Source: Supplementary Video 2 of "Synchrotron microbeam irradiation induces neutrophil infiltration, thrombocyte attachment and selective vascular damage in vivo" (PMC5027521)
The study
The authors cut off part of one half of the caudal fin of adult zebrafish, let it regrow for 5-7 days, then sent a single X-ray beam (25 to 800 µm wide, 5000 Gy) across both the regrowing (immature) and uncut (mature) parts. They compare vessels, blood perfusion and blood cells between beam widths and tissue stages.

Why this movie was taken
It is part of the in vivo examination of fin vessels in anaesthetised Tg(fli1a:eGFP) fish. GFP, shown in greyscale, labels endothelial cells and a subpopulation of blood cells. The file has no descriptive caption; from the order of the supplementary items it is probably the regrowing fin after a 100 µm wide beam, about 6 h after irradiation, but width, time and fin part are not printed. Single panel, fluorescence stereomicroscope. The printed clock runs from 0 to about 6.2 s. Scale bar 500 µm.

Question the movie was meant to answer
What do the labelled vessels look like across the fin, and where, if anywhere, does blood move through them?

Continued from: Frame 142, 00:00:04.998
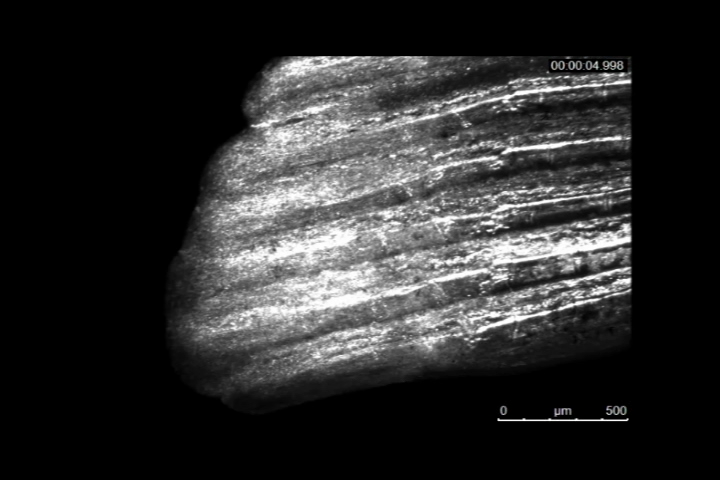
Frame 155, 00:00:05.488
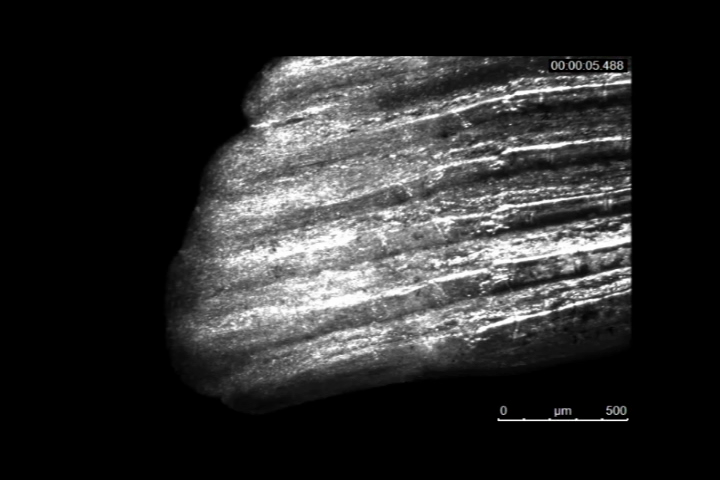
Blood continues on its two opposed courses. Beside the lowest ray, beads and gaps give way to longer, smoother streaks near the body, but the vein keeps moving at about 105 µm/s, so cells lining up closely explain the streaks better than a local speed-up. The other main veins return blood at about 60-90 µm/s, and arterial cells beside the first and third rays go toward the tip at roughly 420 and 750 µm/s.

Continued flow for over five seconds means that these channels have an open inflow from the arteries and an open outflow toward the body. Blood must cross between them somewhere short of the front. One candidate is a cross-channel near the front above the first ray's vein, where cells also move.

The walls, paired bars and patchy tissue below the fourth vessel hold still. The plexus beyond the front has not gained any visible flow, so if it is being bypassed, no reopening is apparent within this record.

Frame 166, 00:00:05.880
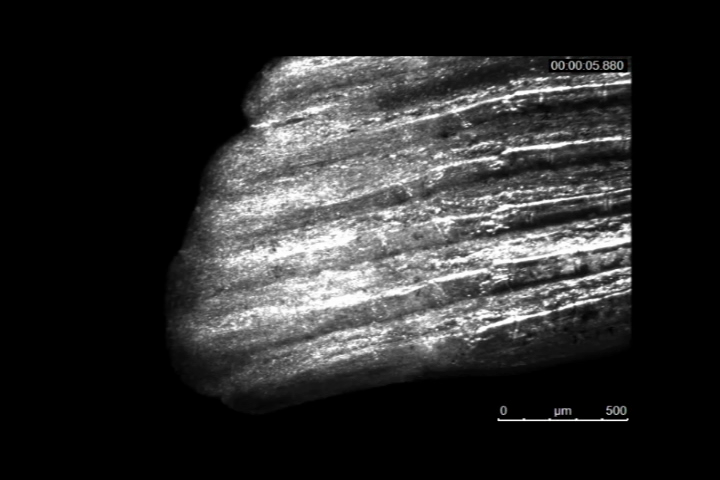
Blood keeps returning through the regrown base, including the second ray's vein just tip-ward of its step. There, scattered bright grains give way by the end to thin bright lines around elongated dark gaps, while the stream goes on toward the body at about 70 µm/s and the step and twisted loop hold still. A group of unlabelled cells, probably erythrocytes, passing between bright walls or labelled cells would look like this.

Along the lowest ray, the smooth streaks break into a clump with a dark centre and then into separate beads. Its speed stays near 120 µm/s, so this is passing blood of uneven make-up and not a forming clot.

Arterial cells still run toward the tip beside the first and third rays. A short way tip-ward of the second ray's gaps, the moving grain ends at the same level as before. The speckle beyond it stays as fixed as the isolated spot below the fourth vessel, so blood there is still not detectably moving.

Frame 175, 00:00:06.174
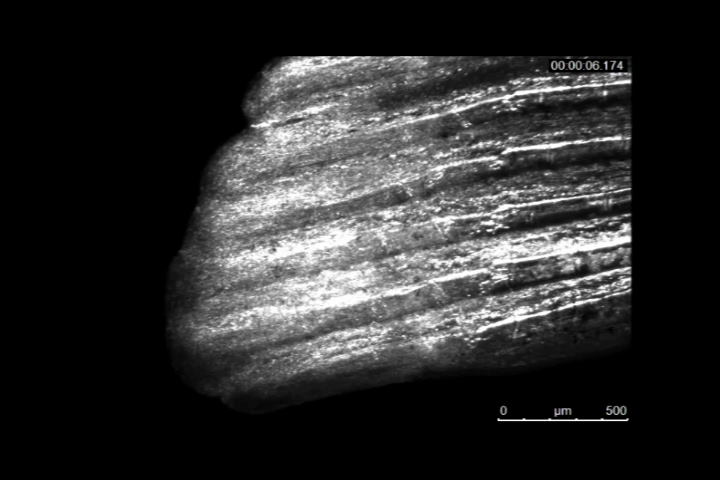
Blood keeps flowing to the end of the record, toward the body in the veins at about 55-120 µm/s and toward the tip beside the first ray at about 340 µm/s. The dark gaps in the second ray's channel have been replaced by bright grains, so they were passing cells or plasma and not holes in the endothelium. The clump along the lowest ray has moved on too, so it was not a lodged clot.

Over six seconds the fin shows two states side by side. The uncut part and the base of the regrowth are steadily perfused, arteries outward and veins inward. From a front about 0.25 mm beyond most steps, nearly straight across the rays, the outer 0.8-1 mm shows bright endothelium but no streaming blood.

Loss of perfusion where the beam crossed immature vessels would produce such a front, and is the likeliest cause. A natural turning point at the cross-branches near that level, or a plexus not yet perfused, remains possible, because the beam itself leaves no visible mark.

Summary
In a mature fin, arteries carry blood outward along the bony rays and veins return it. Regrowing tissue first builds a dense endothelial plexus, later remodelled into arteries and veins. Here fli1a:eGFP endothelium spans most of the fin: long ray vessels toward the body, a speckled mesh toward the tip, and a dim rim. From 0 to 6.2 s the vessel walls, their sideways steps and the outlines of the twisted branches held still.

Blood moved throughout on the body side. Grain beside all five ray vessels travelled toward the body at about 50-130 µm/s: venous return. On the other side of the bright line, sparser cells ran toward the tip at about 400 µm/s along the first ray and, less certainly, 700 µm/s along the third: arteries. A fine vessel between the second and third rays returned single labelled cells at about 45-70 µm/s. Venous speed was steady; changes in texture came from cell spacing, with no detectable pulse.

All this motion ended at a nearly straight front across the rays, about 0.25 mm tip-ward of most steps. Beyond it, over the outer 0.8-1 mm, the plexus kept its speckle pattern from start to finish.

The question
The movie largely answers this. Any single frame, such as 0.000 s, shows labelled vessels from the body side to near the tip, with no obvious vessel-free band. Successive frames, for example 0.000-0.196 s and 3.136-3.625 s, show blood flowing in arteries and veins of the uncut part and through the base of the regrowth. The outer plexus shows none, apart from a few spots creeping at perhaps 10 µm/s in one cross-branch. A stream with a fifth of the veins' contrast would have been noticed there, so it is effectively unperfused, though very faint or slow flow cannot be excluded.

Other work finds perfused vessels in 5-7 day regenerates behind a poorly perfused sprouting rim (PMC4780710; PMC8484481), so this broad stasis is abnormal. In another movie of the study, of rays with regular joints that look mature, opposed streams run across most of the field without such a front. Interruption by the beam in immature vessels is therefore the likeliest cause, but there is no unirradiated regenerate and no visible beam track to prove it.

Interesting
First, vessels outlast their flow. Endothelial signal stays strong beyond the front although blood does not stream there. I am confident of the contrast, moderately confident of the beam as cause. Imaging the same regenerate before irradiation and hourly afterwards, with sham controls, would test when flow stops; fluorescent dextran would reveal leakage or very slow filling.

Second, arterial blood must cross to the veins at or before the front. A moving cross-channel near the front above the first ray's vein is one candidate, and some twisted branches seem to carry the arteries past the steps. Whether these shunts opened because the plexus was blocked or existed already is unknown. Confocal imaging at hundreds of frames per second, with an erythrocyte reporter, before and after irradiation, would decide this.

Third, the steps lie out of rhythm with the paired bars, which repeat about every 0.27 mm and are probably joints, so the steps probably mark the old cut about 1.2 mm from the tip. If so, the cut is not what stops the blood. I am moderately confident; a bone stain before cutting and after regrowth would settle it.

